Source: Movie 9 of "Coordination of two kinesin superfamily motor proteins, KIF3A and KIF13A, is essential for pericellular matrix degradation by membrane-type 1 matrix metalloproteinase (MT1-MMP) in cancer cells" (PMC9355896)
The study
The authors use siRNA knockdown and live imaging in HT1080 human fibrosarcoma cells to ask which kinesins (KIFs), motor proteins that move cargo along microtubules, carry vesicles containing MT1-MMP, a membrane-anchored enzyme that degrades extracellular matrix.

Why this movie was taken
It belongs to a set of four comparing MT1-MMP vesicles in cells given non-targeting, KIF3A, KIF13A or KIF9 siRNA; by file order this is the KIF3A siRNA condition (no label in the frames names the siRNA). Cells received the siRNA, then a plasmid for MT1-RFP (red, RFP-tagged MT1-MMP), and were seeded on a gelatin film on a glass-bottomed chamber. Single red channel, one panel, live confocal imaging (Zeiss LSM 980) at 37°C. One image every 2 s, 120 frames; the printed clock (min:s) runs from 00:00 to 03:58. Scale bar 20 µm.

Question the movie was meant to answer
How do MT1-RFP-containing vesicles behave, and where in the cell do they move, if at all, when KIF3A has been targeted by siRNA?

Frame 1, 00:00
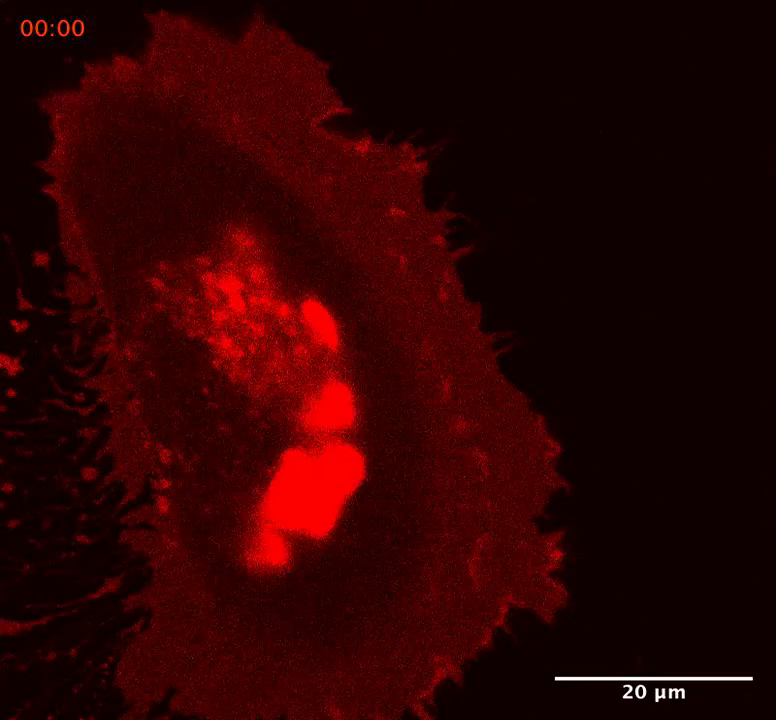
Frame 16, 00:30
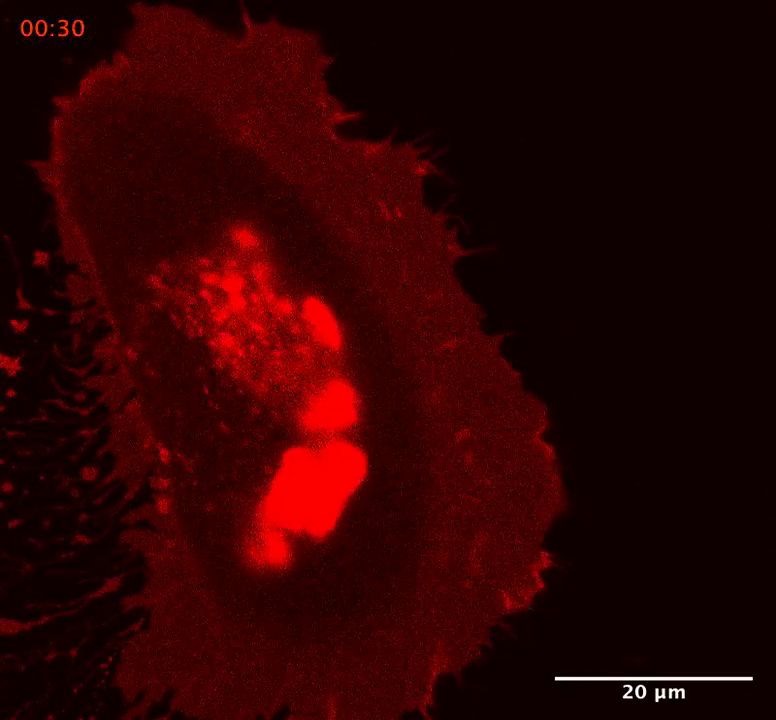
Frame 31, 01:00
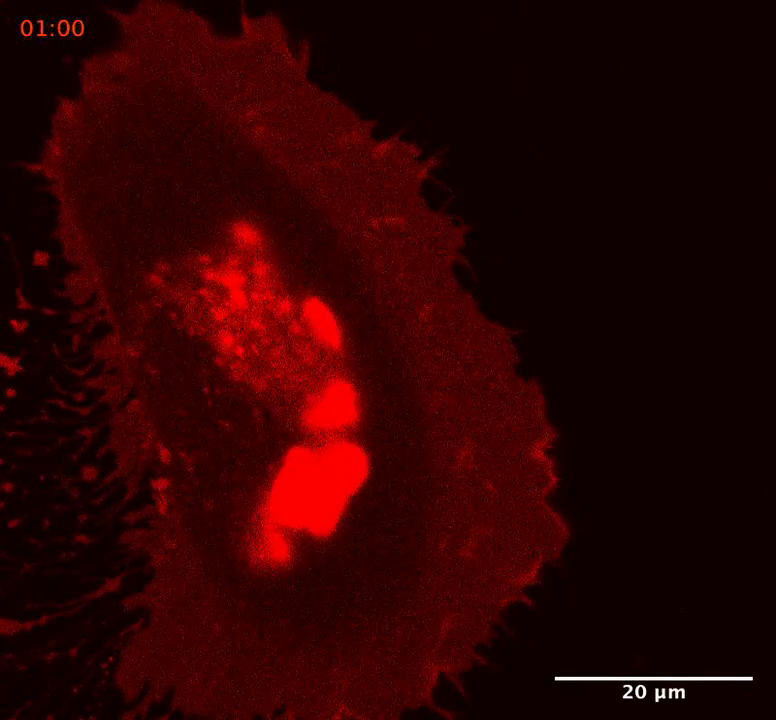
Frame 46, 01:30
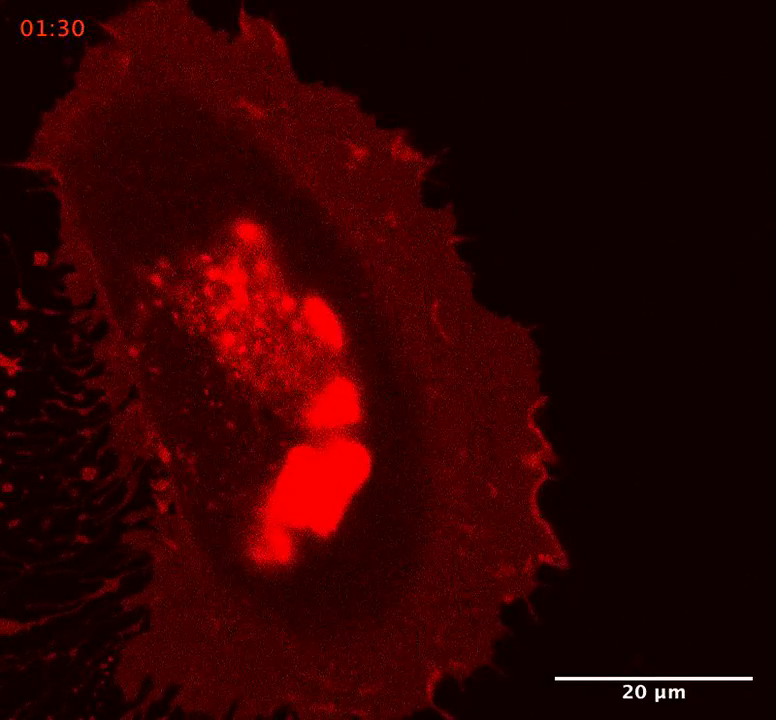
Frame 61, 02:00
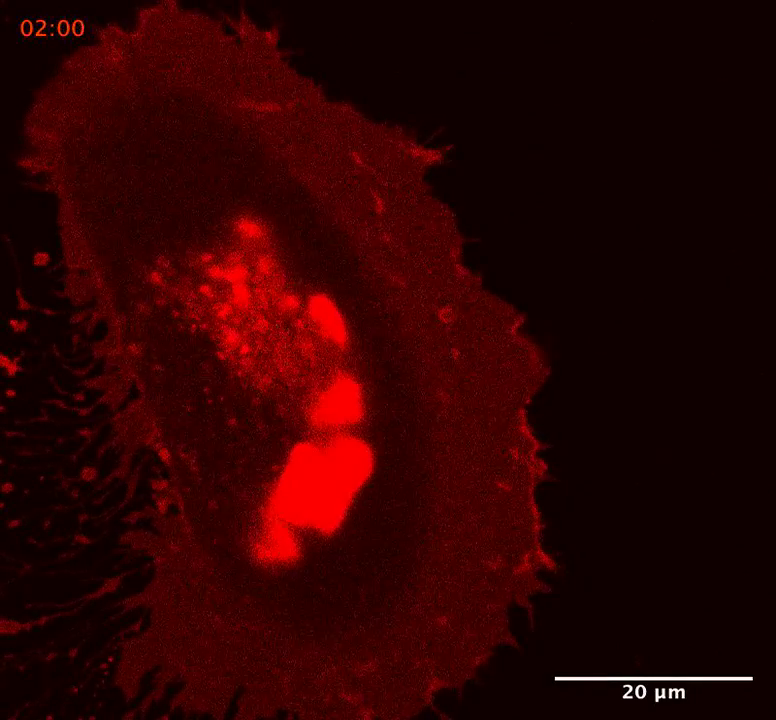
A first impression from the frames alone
Long-range traffic looks absent in both directions, not only outward. Seen: no bright punctum can be followed on a multi-micrometre run away from the store or back toward it, and nearby puncta only regroup locally. Known: losing one kinesin need not stop dynein-driven inward movement, but opposing motors on a shared cargo can depend on each other. Inference: if real, the loss of both directions points to coupled motors, carriers detached from microtubules, or cargo locked in the store, rather than a simple outward defect. One cell and 2 s sampling cannot separate these.

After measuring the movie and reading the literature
Enzyme vesicle runs scarce, not absent, both ways
In the one cell filmed after targeting the motor KIF3A, no clear vesicle run back to the central store and only one faint multi-micrometre run outward were found, whereas the one control cell shows both; the paper already says sideways movement is lost, and the cause is untested.

What cannot be tested comes first. These files hold one cell per siRNA, with no rescue, microtubule label or dynein cargo. They cannot show that KIF3A loss causes what is seen, nor that opposing motors are coupled. Measures of how far puncta move also fail to separate this cell from the control.

HT1080 cells send MT1-MMP out from a perinuclear store, and some carriers return. The first reader saw neither direction. In the one KIF3A siRNA cell I found 0 clear inward and 1 clear outward multi-micrometre runs in 12 sector kymographs. The tracker's eight radial candidates there, five inward and three outward, were false joins between mostly static puncta. In the one control cell about 5 of 20 inspected candidates were genuine, three inward and two outward, and the kymographs show more. The KIF9 siRNA cell has bright moving carriers; the KIF13A siRNA cell has almost none.

So 'scarce' holds and 'absent' does not. A faint punctum travels about 4.8 um from the store toward the left margin between frames 57 and 83, against the direction of the cell's own drift. Injected bright puncta were mostly recovered (26-30 of 30), but dim, fast ones only half the time. The store drifts 2.4 um during the movie, and this produces slow apparent inward shifts on the left. Slow tubular and ring-like structures also move in the lamella, mainly along the margin; I take these for membrane folds or large endocytic structures (inference).

Few mobile carriers leaving the store would explain both directions without coupled motors, and fits the authors' model that KIF3A acts between trans-Golgi and endosomes. Against it, puncta do exist outside the store, one carrier runs outward, and the paper's Fig. 8 still shows MT1-MMP on the ventral surface after KIF3A siRNA. A difference between single cells or focal heights is almost as likely: the control section is more even in brightness, although the KIF9 siRNA cell also has a dark body and still shows traffic.

The authors already write that KIF3A knockdown 'completely eliminated lateral movement', and elsewhere name only outward transport. I found no figure or supplement plotting these movies. The nearest mechanism paper I opened reports two-way loss for integrin vesicles without KIF1C. What is left is small: inward runs examined separately, and one outward exception to 'completely', both from a single cell.

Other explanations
1) Cell-to-cell and optical-section difference (about 0.35). For: n = 1 cell per condition; main has a dark zone near the store (49.5 against 68 in lamella), NT is more even (62 against 79); the main cell moves 2.4 um, the others 0.6 um or less. Against: the KIF9 siRNA cell is also darker in the body (42 against 52) and shows abundant bright carriers. 
2) Coupled opposing motors (about 0.1). For: bidirectional loss after losing one motor is known. Against: nothing here shows dynein on stalled carriers, and puncta keep local motion. The deciding test, a dynein cargo in the same cell, cannot be run. 
3) Dim or fast carriers missed (about 0.1). For: 15/30 recovered at amplitude 12 and 0.6 um/s; the one outward run was dim. Against: NT runs are seen under the same sampling, where injected recovery is no better (11/30). 
4) Detached tracks, or overexpressed cargo locked in the store (about 0.05): untested; the store is saturated in every movie.

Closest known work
PMC9355896 (opened; source): same movie, lateral movement said to be eliminated. Left over here: inward runs looked at separately (0 clear in 1 cell) and one dim outward run that 'completely' overlooks. 
PMC11996680 (opened, passages): nearest for the mechanism; cites KIF1C depletion reducing integrin-vesicle transport equally both ways. Same kind of two-way loss; different motor and cargo, and many measurements rather than one cell. 
PMC10494930 (opened, passages): cites Wiesner 2010 that kinesin-1 and kinesin-2 drive outward and dynein inward MT1-MMP transport in macrophages; no directional count after KIF3A loss in the passages read. Wiesner 2010 was not opened. 
PMC8319186, PMC4021352, PMC7710357 (search openings only): motor coordination on other cargoes.

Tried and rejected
Velocity-tuned path sum with time-shuffled null: in the fast version NT showed no consistent excess over shuffle, so it failed its positive control. 
Motion-model linkers on time-median-subtracted spots: real counts mostly at or below shuffle even in NT and KIF9. 
Nearest-neighbour linker, 5-point runs: mostly at or below shuffle (main 13 against 22-26). 
Nearest-neighbour linker, 7-point runs: passed injections but gives false joins; individual inspection rejected 8 of 8 radial calls in main and about three quarters of the 20 inspected in NT, so its counts are not used as evidence. 
Slow smoothed tracker: favours slow lamellar structures (main 8, NT 1) and misses stop-and-go vesicles. 
Whole-frame registration is affected by the fixed clock and scale bar; replaced by store-only registration. A check returned no output.

